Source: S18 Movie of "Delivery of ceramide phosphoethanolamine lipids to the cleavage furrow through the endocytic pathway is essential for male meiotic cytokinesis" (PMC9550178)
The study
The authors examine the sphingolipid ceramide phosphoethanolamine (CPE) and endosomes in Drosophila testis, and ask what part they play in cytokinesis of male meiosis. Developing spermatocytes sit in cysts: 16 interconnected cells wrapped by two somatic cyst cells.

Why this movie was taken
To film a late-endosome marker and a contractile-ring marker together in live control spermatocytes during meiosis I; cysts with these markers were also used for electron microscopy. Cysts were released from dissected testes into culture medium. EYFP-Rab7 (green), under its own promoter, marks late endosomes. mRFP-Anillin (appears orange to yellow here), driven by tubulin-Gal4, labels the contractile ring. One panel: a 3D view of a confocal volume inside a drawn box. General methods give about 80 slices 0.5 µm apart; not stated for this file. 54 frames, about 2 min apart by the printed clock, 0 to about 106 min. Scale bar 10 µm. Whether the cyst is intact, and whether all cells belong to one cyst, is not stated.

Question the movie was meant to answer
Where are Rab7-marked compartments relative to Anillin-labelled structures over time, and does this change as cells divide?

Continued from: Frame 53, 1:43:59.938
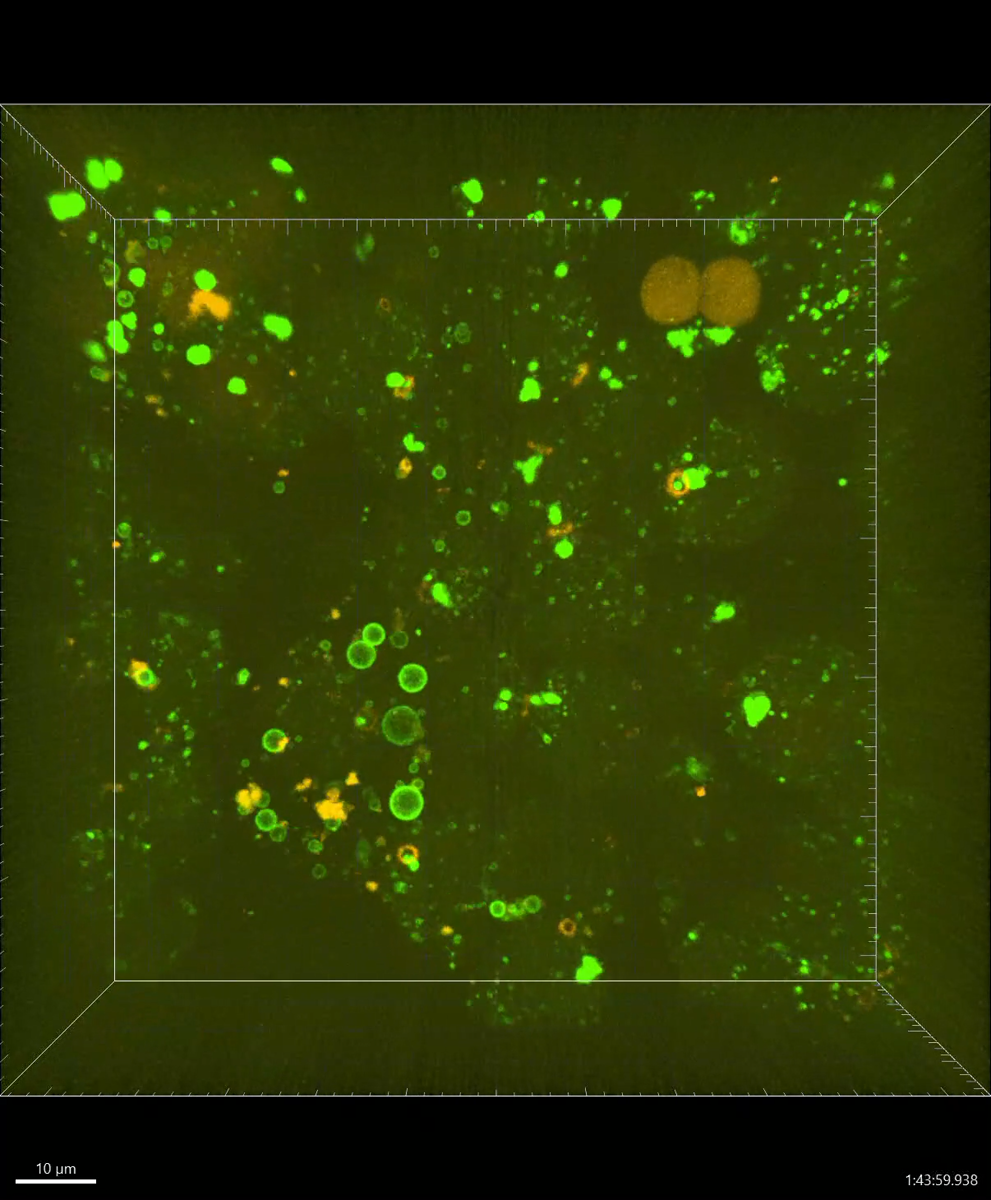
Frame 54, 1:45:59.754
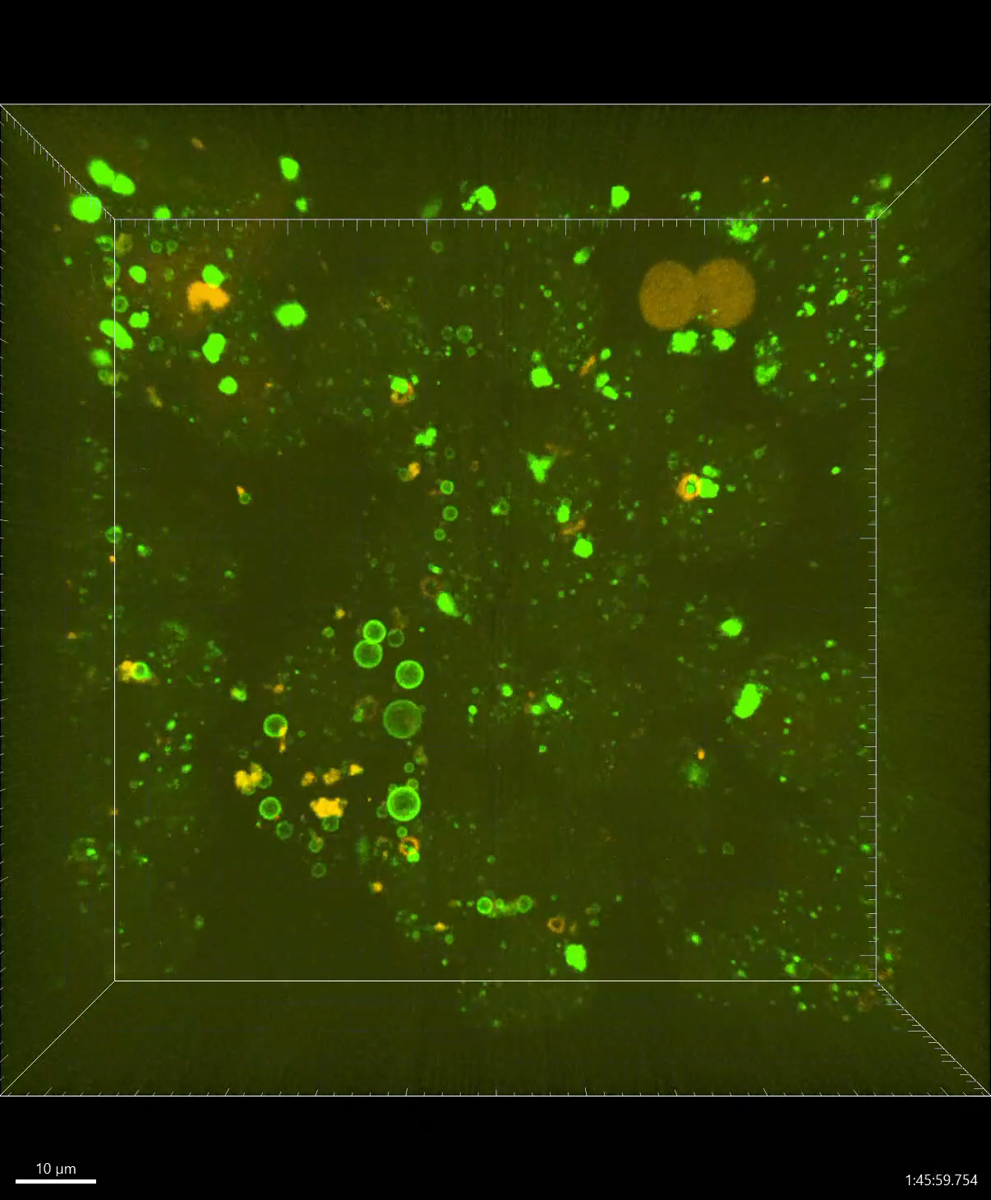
Spermatocytes now hold their furrows as stable bridges, and over these last two minutes the rings stay near 2.5–3.5 µm with no new one forming. At the bridge seen as a short Anillin bar, the flanking late endosomes and the bar turn together by roughly 10–15° while the endosomes stay about 4.5–5 µm apart. Endosomes on opposite sides of one ring canal, one in each daughter, would behave like this.

Separation is not uniform. One ring opens to view with its endosome now clear of it, while another's endosome overlaps the rim slightly more. The partner I saw moving out to 7 µm goes no farther, and the last ring still holds a small Rab7 body. Loosening is therefore variable, and turning rings explain some of it.

The bright pair has dimmed steadily but keeps its size and sharp outlines, so bleaching rather than nuclear release probably explains its loss, and it made no ring. Overall, late endosomes are scattered before division, gather at closing furrows, and later often lie beside the bridges; whether they deliver membrane or CPE is not shown here.

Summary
Dividing spermatocytes release Anillin from the nucleus, build an equatorial ring from it, and narrow that ring to a lasting bridge while late endosomes change position around it. At the start, Anillin fills many nuclei, a few cells already show it faintly throughout, and Rab7 endosomes lie scattered. Eight nuclei then probably empty one after another over the first 30 minutes, starting with two almost together; all nuclei bleach, but these fall much faster than ones that never empty, and only a very faint cell-sized haze follows. The first clear ring appears at 24 minutes, and the first four arise at or beside the faint whole-cell spheres, so those cells had probably released Anillin before filming. From about 46 to 70 minutes further rings form where nuclei had emptied, some 40–50 minutes after each loss. At least ten rings are seen, with signs of one or two deeper or dimmer ones. They are about 10–16 µm across when first outlined, narrow over roughly 10–20 minutes, and slow at 2.5–4 µm, consistent with incomplete cytokinesis leaving ring canals. Late endosomes gather within the rings, then often come to lie beside or on both sides of them. The bright pair dims steadily without emptying or making a ring, so not every labelled cell divides.

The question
Rab7 compartments do change position relative to Anillin as cells divide. They are scattered before furrowing (0–20 minutes), gather inside or between the edges of closing rings (34–90 minutes), and later often lie beside the bridges (78–106 minutes). In three upper cells, late endosomes cover almost none of the future ring centre early on and about a quarter to two fifths of it during closure. The best frames are 42 and 78 minutes, with endosomes inside open rings, and 106 minutes, with endosomes flanking small ones. The movie answers the question partly: the pattern recurs in several cells, but the projection hides depth, so contact with the furrow is unproven. Some endosomes never join rings, some stay at bridges, and at least one lay at its ring's site before the ring formed. Whether endosomes supply CPE or help constriction is not tested.

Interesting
1. Division is staggered: ring onset spreads over about 45 minutes, whereas in the study's control cyst (S2 movie) central-spindle bands appear in nearly all cells within about 10. Because nuclear loss leads ring onset by a similar interval in each cell, the stagger is set at entry, not during furrowing. A signal may spread through ring canals, or separate cysts may be present. The order is clear, the cause a guess. Label cyst boundaries and a cell-cycle reporter, and compare mutants with defective intercellular connections.

2. Late endosomes group before the ring tightens, then separate to opposite sides. Central-spindle microtubules might collect them and later share them between daughters; in the S2 control the midzone marker fades as rings reach their final size, which fits the timing. I am moderately sure of the pattern, less of the mechanism. In the cpes mutant filmed with the same markers (S21 movie), wide rings fail to close and many endosomes stay loosely spread inside, with some clumps, so squeezing and transport are not yet separated. Co-image tubulin and a membrane marker, depolymerise microtubules after ring assembly, and track endosomes in 3D.

3. Swollen, Rab7-lined endosomes become more numerous, from about four at 0 minutes to about seven at 106, mostly outside rings. This could reflect endosome fusion, blocked lysosomal maturation, or stress from culture and light; some may have moved into view. The increase is fairly clear, but the cell type is unknown. Use a somatic-cell marker, an acidity dye and cysts cultured without imaging.

